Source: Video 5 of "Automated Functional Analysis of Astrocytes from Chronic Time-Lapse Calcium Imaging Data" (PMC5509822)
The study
The authors present FASP, software that finds regions of astrocytes sharing one calcium time course (allowing for delays as a signal spreads) and extracts that time course. They test it on synthetic data and on cultured astrocytes.

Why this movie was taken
It belongs to an ATP dose series (none, 1, 10 and 100 µM) on cultured rat hippocampal astrocytes; this is the 1 µM sample. Cells carry the calcium sensor GCaMP6 (lentiviral, EF1a promoter), shown in green pseudo-colour, brighter when calcium rises. Confocal time series; ATP was added during the first several frames and left in. Left panel: input images. Right panel: the same images with the outlines of regions detected by the software, drawn in carmine on every frame. Each panel is 512 × 512 pixels. The methods give a 2 s interval; whether every recorded frame is in this file is unsure. No clock or scale bar is printed.

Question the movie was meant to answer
Does calcium signal change in these cells with this dose of ATP, where and when, and how do any changes relate to the outlined regions?

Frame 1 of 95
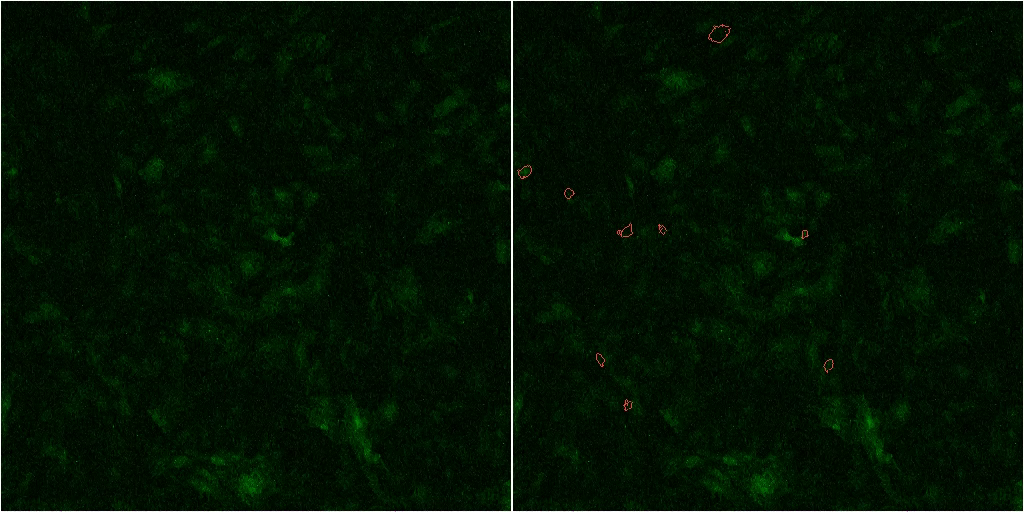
These rat hippocampal astrocytes form a crowded culture in which flat cell bodies and their processes overlap, each carrying GCaMP6 in its cytosol. At rest, astrocytes keep cytosolic calcium low by pumping it into the endoplasmic reticulum and out of the cell. In other work, extracellular ATP acts mainly through Gq-coupled P2Y receptors: phospholipase C makes IP3, which opens store channels in the ER, while P2X channels can add calcium entry. Gap junctions and released ATP can pass the signal to neighbours. The experiment asks whether 1 µM ATP is enough to trigger this cascade, and whether it does so across the sheet or only in some cells or parts of cells.

For now the culture looks near rest, with most cells only faintly fluorescent. A small branched cell near the centre and a few elongated or clustered cells lower down are brighter, but one frame cannot separate raised calcium from stronger sensor expression or thicker cytoplasm. The nine outlined regions, each much smaller than the field and mostly dim inside, are drawn on every frame, so they mark where the software found a shared time course, not activity at this moment. Whether ATP has reached the cells yet is not visible.

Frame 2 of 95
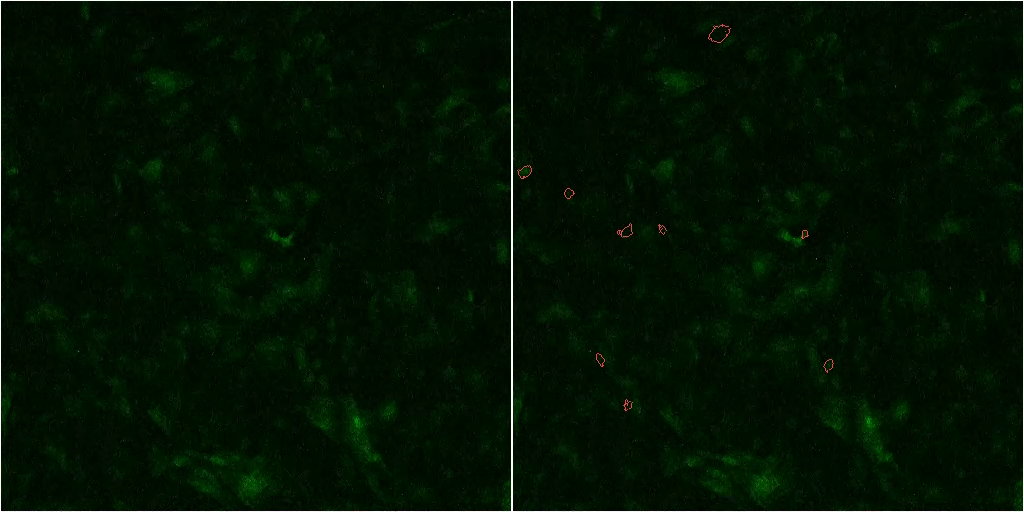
The astrocytes stay at rest over this single step, about 2 s if every recorded frame is kept: no cell or process shows a GCaMP6 rise that stands out from frame-to-frame noise, and no signal spreads between neighbours. The same cells remain the brightest, including the small branched cell near the centre and the elongated and clustered cells lower down, and the outlined regions stay as dim as before. The faint loss of haze and grain affects the whole field alike, so it is better read as image noise or video compression than as calcium falling.

This quiet does not yet tell us that 1 µM ATP is too weak. ATP may not have been added or mixed down to the cells, and in other work the steps from P2Y receptor to IP3 to store release often take a few seconds. The steady brightness of the central cell fits strong sensor expression or thick cytoplasm, though sustained high calcium is still possible.

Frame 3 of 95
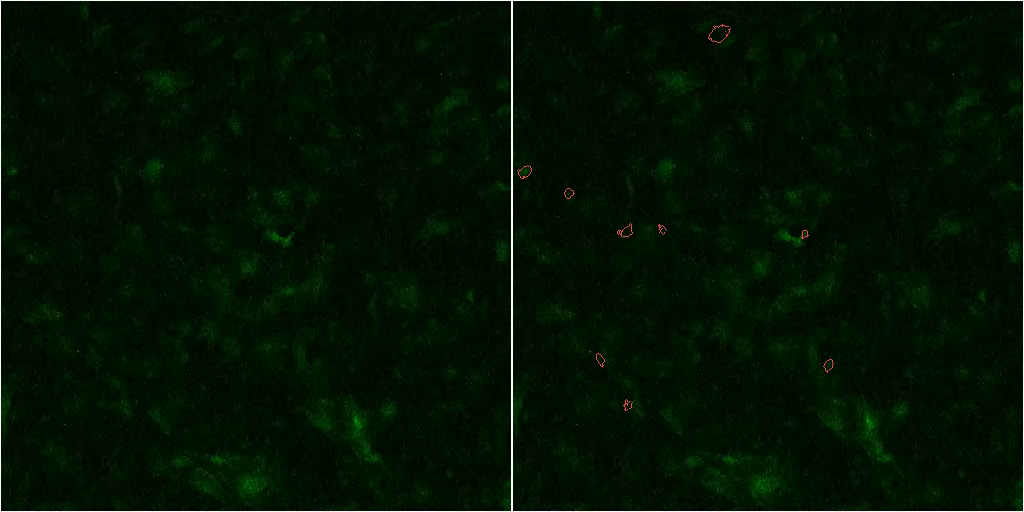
The astrocytes remain at baseline: across the third frame no cell body or process shows a GCaMP6 rise larger than the flicker between frames, and no neighbouring cells brighten in sequence as they would if a calcium wave were passing. The small branched cell near the centre keeps its shape and brightness, as do the brighter cells lower down, and the outlined regions stay as dim as they were. Small differences in faint patches among the cells around the central one have no consistent direction.

Steady signal over three frames, about 4 s if none were dropped, weakens the idea that the bright cells are in the middle of a brief calcium transient; uneven sensor expression or cell thickness probably explains them. Since the moment of ATP arrival cannot be seen, the quiet may simply be the period before stimulation, or the lag before enough IP3 builds up to open the ER stores.

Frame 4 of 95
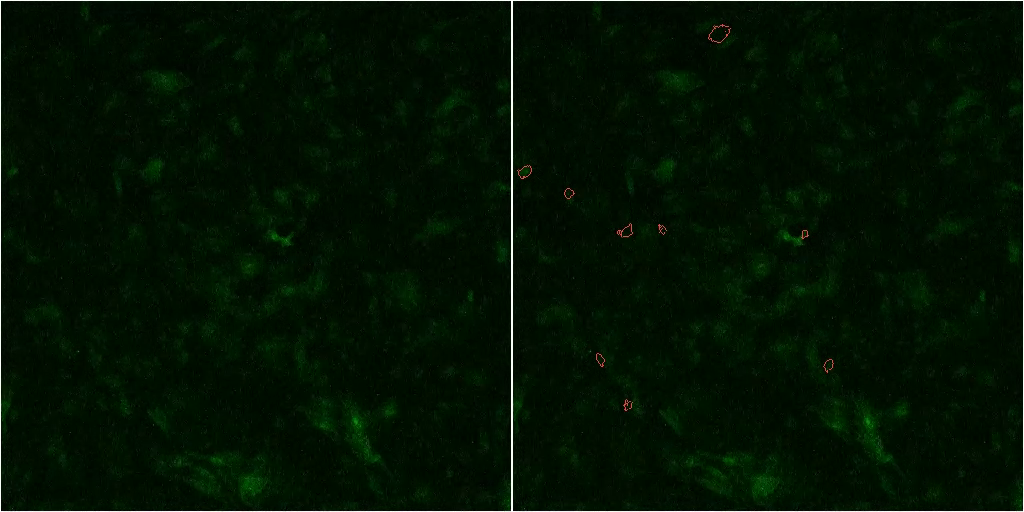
The astrocytes stay at rest through the fourth frame, with no GCaMP6 rise that clearly exceeds flicker and no brightening passed from cell to cell. The rounded cell just below the central branched one looks slightly more distinct, and so does part of the cell cluster near the lower edge. Both differences are about as small as the noise, so they would count as early store release only if they grow over the next frames. None of the outlined regions brightens inside.

About 6 s have now passed if no frames were dropped, and calcium removal still appears to match any leak or entry across the culture. If ATP has already arrived, receptor activation in these cells has not yet produced a visible release. If it has not, this is simply the baseline against which the 1 µM response should be judged.

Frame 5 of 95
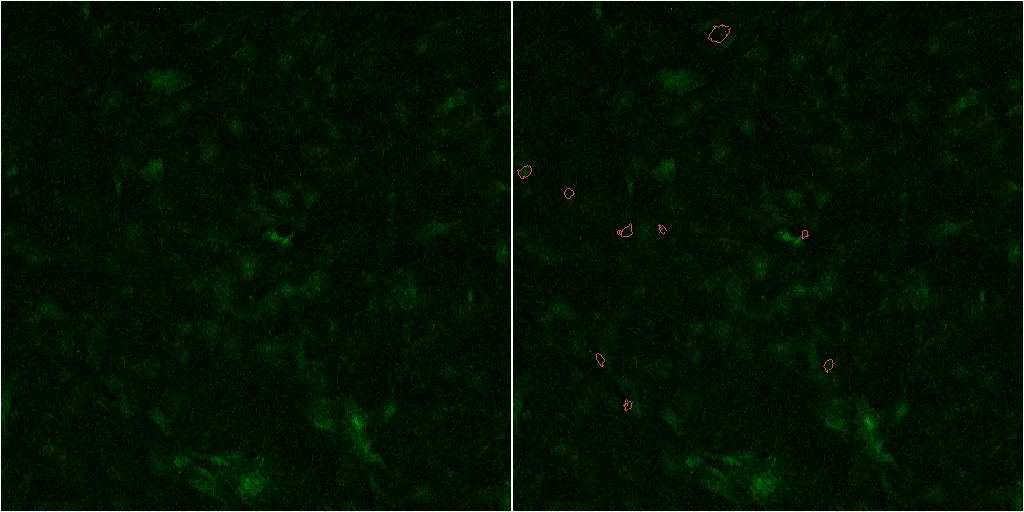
The astrocytes still hold calcium near baseline: no cell body or process gains GCaMP6 signal beyond flicker, nothing passes between neighbours, and the outlined regions stay dim. The two weak candidates from the last frame did not grow. The rounded cell below the central one is less distinct again, and the cluster near the lower edge is about as bright as before, so neither supports early store release.

The central cell keeps the same form, a bright crescent along the edge of a dark oval. The oval could be its nucleus, if the sensor is kept out of it, or a gap between cells; it is about as dim as the emptiest parts of the field, so a gap is quite possible. The unchanged outline and position argue against any remodelling or movement of this cell. After roughly 8 s, if no frames were dropped, a response to 1 µM ATP is still not visible, and its arrival remains unknown.

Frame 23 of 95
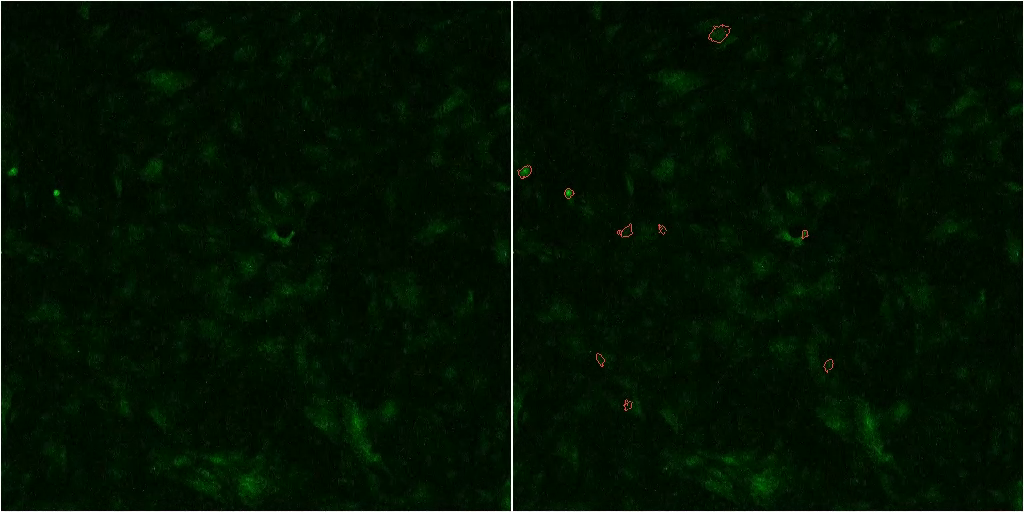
Calcium has now risen in seven of the nine outlined regions, while most of the sheet remains at baseline. Six rose together at frame 19, about 36 s into the movie if no frames were dropped, and the edge-most region on the left followed one frame later. They lie far apart, from near the top of the field to the lower left and in to the central crescent-shaped cell, where only one tip brightened. By now the elongated lower-left region has almost recovered and most others are falling, but the two compact spots near the left edge remain bright.

The cytoplasm between those two spots stays dim, although a patch on the inner spot's other side brightened weakly. Calcium waves in other astrocyte cultures travel at roughly 9–23 µm/s (PMC5640625) and would probably need several frames to link sites this far apart. A shared trigger such as arriving ATP therefore fits better than one wave or unrelated spontaneous transients, though the flow from adding solution could also act everywhere at once. Each site may be a process tip or small cell where P2Y receptors or IP3-sensitive stores are unusually dense.

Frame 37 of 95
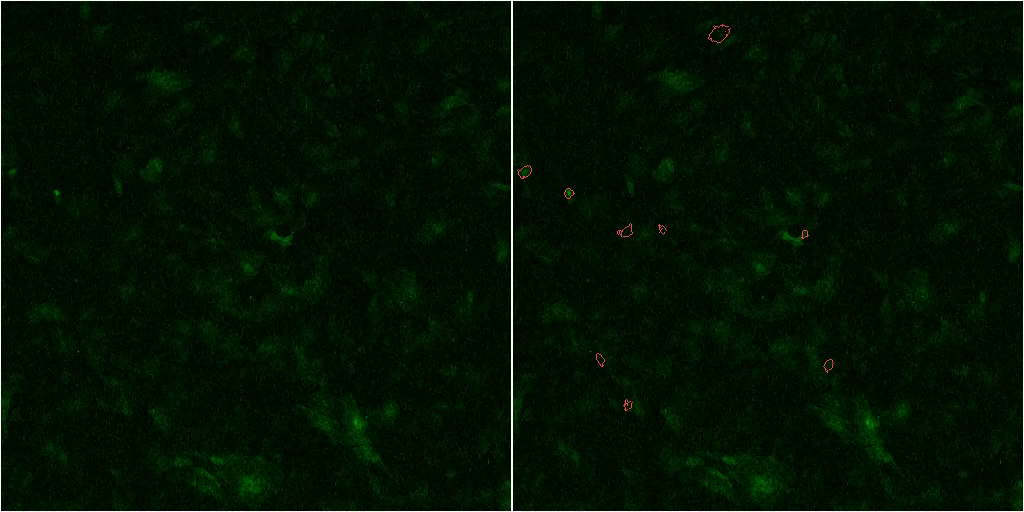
Two further outlined regions joined late, and calcium is now falling everywhere. A small site beside the elongated bright cells lower down rose abruptly at frame 25, about 12 s after the first group if no frames were dropped, and was half gone within about 6 s. A lower-left region rose more gradually, peaked near frame 29 and has since faded. All nine regions have therefore had a rise. The delay could mean later ATP arrival or slower IP3 build-up at these sites, or a message from neighbours that left the sheet between them dim.

The edge-most spot peaked at frame 24, fell by half in about 6 s and is back near its starting brightness. The inner spot rose first but still holds about half its peak signal. This mismatch in decay means the sites clear calcium independently even if they shared a trigger.

ER and plasma-membrane pumps are probably clearing the calcium as store release closes down. In other work, receptor desensitization, IP3 breakdown and ATP breakdown by surface enzymes can end a response while agonist remains. The longer tail at the inner spot may mean slower clearance or some continuing release or entry. Most of the sheet is unchanged, so the response is sparse.

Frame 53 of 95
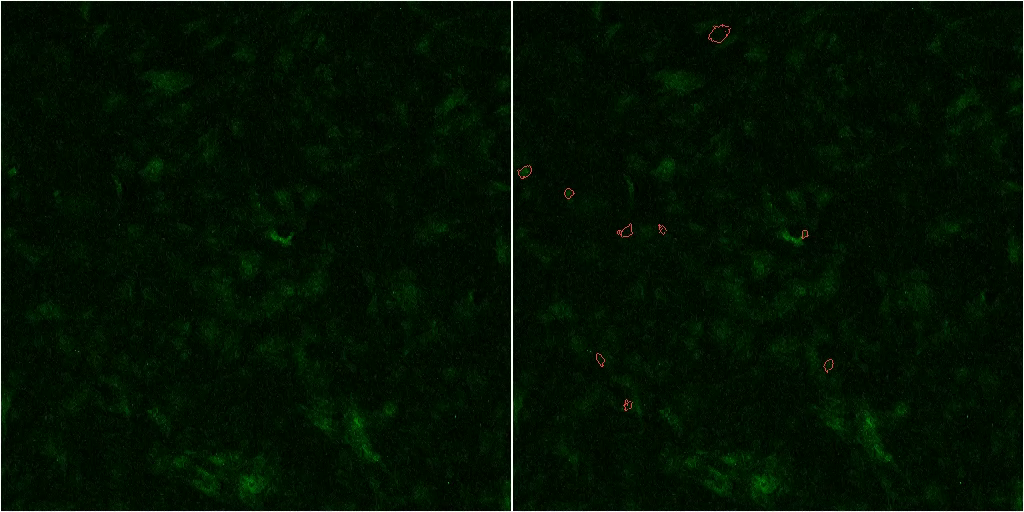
The astrocytes have cleared most of the remaining local calcium. The inner spot near the left edge, the last to stand out clearly, has lost about nine tenths of its extra GCaMP6 signal, most of it by about frame 46. Its slower decay therefore ended in recovery rather than a lasting plateau, so pumping into the ER and out of the cell probably overtook any continuing release or entry. The edge-most spot keeps a faint glow, but it was just as bright before its transient, so this is probably sensor-rich or thick cytoplasm rather than calcium left to clear.

No second rise is evident about 32 s after the last note, if no frames were dropped, and no signal has spread into the surrounding sheet. The other outlined regions stay quiet, and the central and lower cells keep their steady brightness. The transients were brief and confined, yet most shared their onset, which fits a weak response to 1 µM ATP at a few sensitive sites better than unrelated spontaneous events. The moment of ATP arrival is still not visible.

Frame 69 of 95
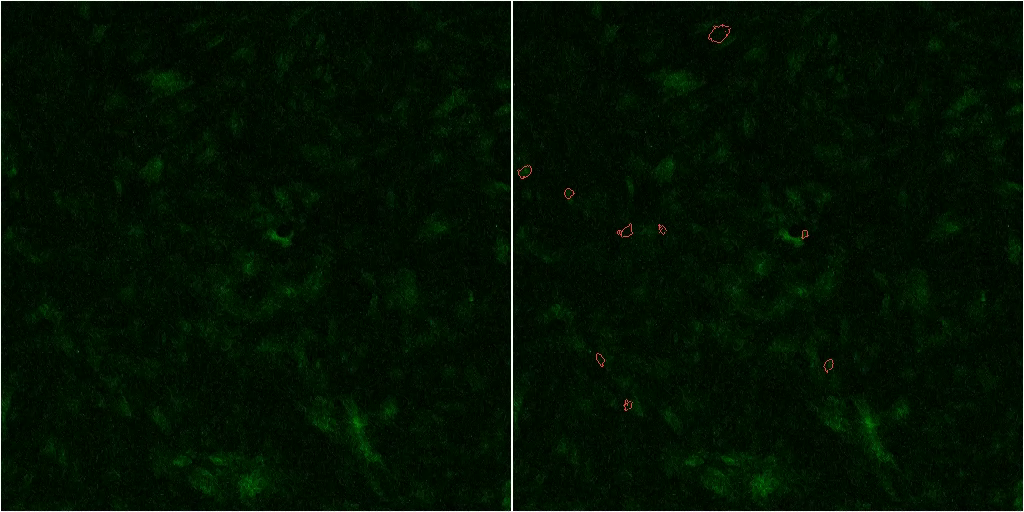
The astrocytes are back at resting calcium, with no second rise in any outlined region and no spread into the surrounding sheet. The spot farther in from the left edge now holds only about a twentieth of its peak signal, close to flicker, so the slowest site has recovered too. The edge-most spot keeps the same faint glow it had before its transient, which again fits sensor-rich or thick cytoplasm.

About 32 s have passed since the last note, if no frames were dropped, without the repeated spikes that cycles of store release and refilling can give in other astrocyte work. The receptors may have desensitized, the ATP may have been broken down, or 1 µM may drive only one round of release; this movie cannot separate those. The central crescent-shaped cell and the lower cells keep their brightness, which further supports uneven expression or thickness. Any response to 1 µM ATP therefore remains sparse, brief and local.

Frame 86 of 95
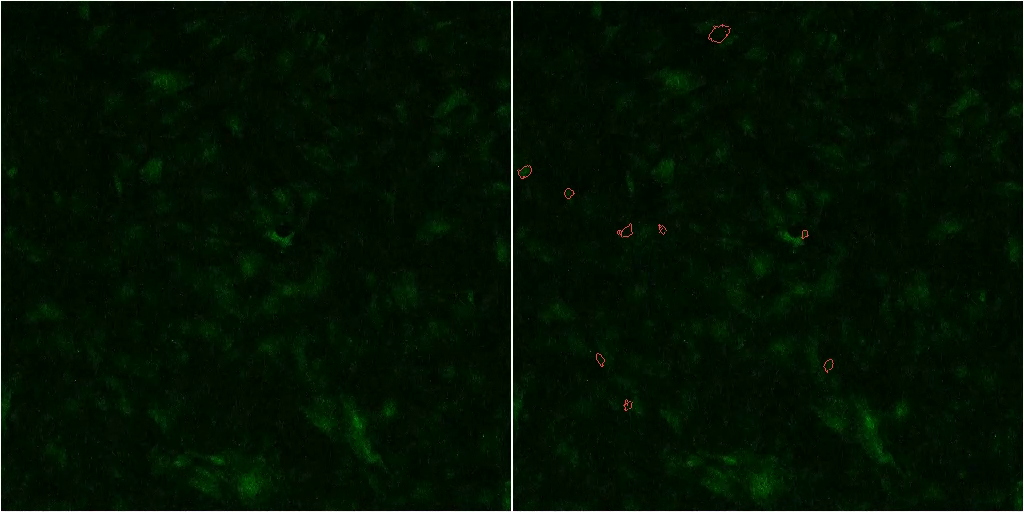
The astrocytes remain at resting calcium: over about 34 s, if no frames were dropped, no outlined region shows a new GCaMP6 rise and no signal passes through the sheet. The spot farther in from the left edge stays dim, so its recovery has held. The edge-most spot keeps the faint glow it had before its transient, so it too is at rest.

The crescent-shaped central cell, the rounded cell below it and the lower cells keep their relative brightness, with no slow upward drift. In other work on cultured human astrocytes, the sustained phase of an ATP response needs calcium entry that resembles store-operated entry (PMC5601250); no such lasting rise is visible at any responding site, which fits little or only local store release. The quiet probably reflects weak receptor drive, desensitization or ATP breakdown, but these cannot be separated. Each of the nine outlined regions has had one rise, and none has repeated it, so the sites did not become oscillators while ATP was presumably still in the bath.

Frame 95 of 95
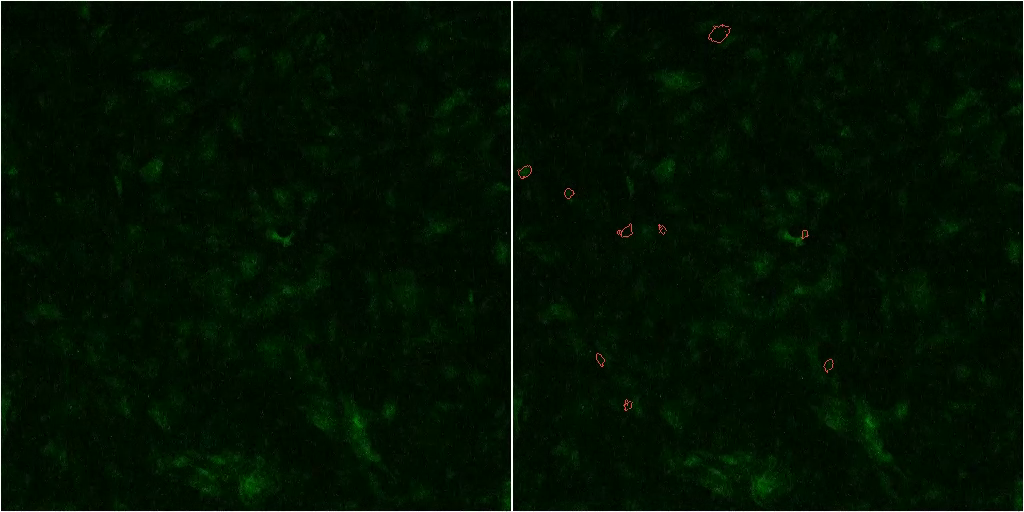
The astrocytes end the recording at resting calcium. Over the last 18 s or so, if no frames were dropped, no outlined region gains GCaMP6 signal and no rise passes between neighbours. The edge-most spot keeps the faint glow it had at the start, which fits sensor-rich or thick cytoplasm.

Over roughly three minutes, each of the nine outlined regions rose once and fell back. Seven began within about 2 s of each other and two started roughly 12–14 s later; the two spots near the left edge were the longest and most conspicuous. Receptor drive at 1 µM was therefore probably enough to open stores at a few sensitive sites but too weak to recruit the whole sheet. In cultured human fetal astrocytes the half-maximal ATP dose is close to 1 µM (PMC5601250), so a partial response is plausible, although sensitivity may differ in these rat cells and surface enzymes may lower the dose they see. The shared onset argues against chance spontaneous activity, but the arrival of ATP is not marked, so a disturbance from adding the solution cannot be excluded by this movie alone.

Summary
Resting astrocytes pump calcium into the ER and out of the cell. In other work, ATP raises it mainly through P2Y receptors, IP3 and store release, with P2X entry possible in rodents. Times below assume 2 s per frame with none dropped.

The culture stayed at rest for 18 frames. At frame 19 (36 s) six of the nine outlined regions rose together, including one near the top of the field, one tip of the central crescent-shaped cell and a compact site a little in from the left edge; an edge-most site followed one frame later. Two lower regions joined at about frames 25–26 (48–50 s). Most sites fell by half within about 6–14 s. The inner site was the exception: it stayed near 80% of its peak or higher until about frame 32 (62 s), reached half near frame 37 (72 s) and had about a tenth left by frame 46 (90 s). Removal probably overtook release or entry as receptor signalling waned. No travelling wave was seen, and no region rose twice through frame 95 (188 s).

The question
Calcium does change, but sparsely: all nine outlined regions rise once, by about 9–44 times their baseline noise, and most of the sheet stays near baseline. Frames 1–5 show the baseline, 19–23 the first rises, 25–29 the late two, 37 the decline and 53–95 the recovery. The rises match their outlines closely; outside them, a patch beside the inner site brightened weakly at the same time.

Where and when are answered well. The cause is supported but not proved. The no-ATP sample of the same study has one outlined region, which rises slowly and alone near frame 51, with no shared onset. The share of the field with a clear gain is about 0.3% without ATP, 0.4% at 1 µM, 19% at 10 µM and 49% at 100 µM. The shared onset and stronger responses at higher doses favour ATP as the trigger. Only one sample per dose is available and ATP arrival is not marked, so disturbance from adding solution, or differences between cultures, remain possible.

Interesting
Seven scattered sites started within about 2 s while the sheet between them stayed dim. That fits a trigger reaching the whole field, such as arriving ATP, better than a cell-to-cell wave, which in other astrocyte cultures moves at roughly 9–23 µm/s (PMC5640625). I am confident of the timing, fairly sure of a common trigger, less sure it is ATP. Faster imaging with a dye marking ATP arrival, a vehicle addition, and P2Y block or apyrase would test this.

The inner site stayed high for about 26 s, then decayed slowly, while its neighbours recovered within seconds. This could mean continued release or calcium entry; GCaMP6f, for one, decays in well under a second in vitro (PMC5138832), so sensor unbinding is probably too fast to explain it. I am fairly sure of the shape, less of the cause. Removing external calcium, or blocking IP3 receptors or store refilling, would separate the sources.

The bright core of the inner signal did not widen while it stayed high, so it may be a confined process microdomain or a small separate cell. EF1a is not astrocyte-specific, so another cell type is possible. I am confident of the confinement, not the identity. A membrane marker with GFAP and microglial staining afterwards would help.

A faint thin line near the upper right corner brightened from about frames 25–30 and persisted to the end. Its shape and persistence suggest a process or fibre coming into focus rather than a calcium transient, but confidence is low. A calcium-insensitive second label would tell.

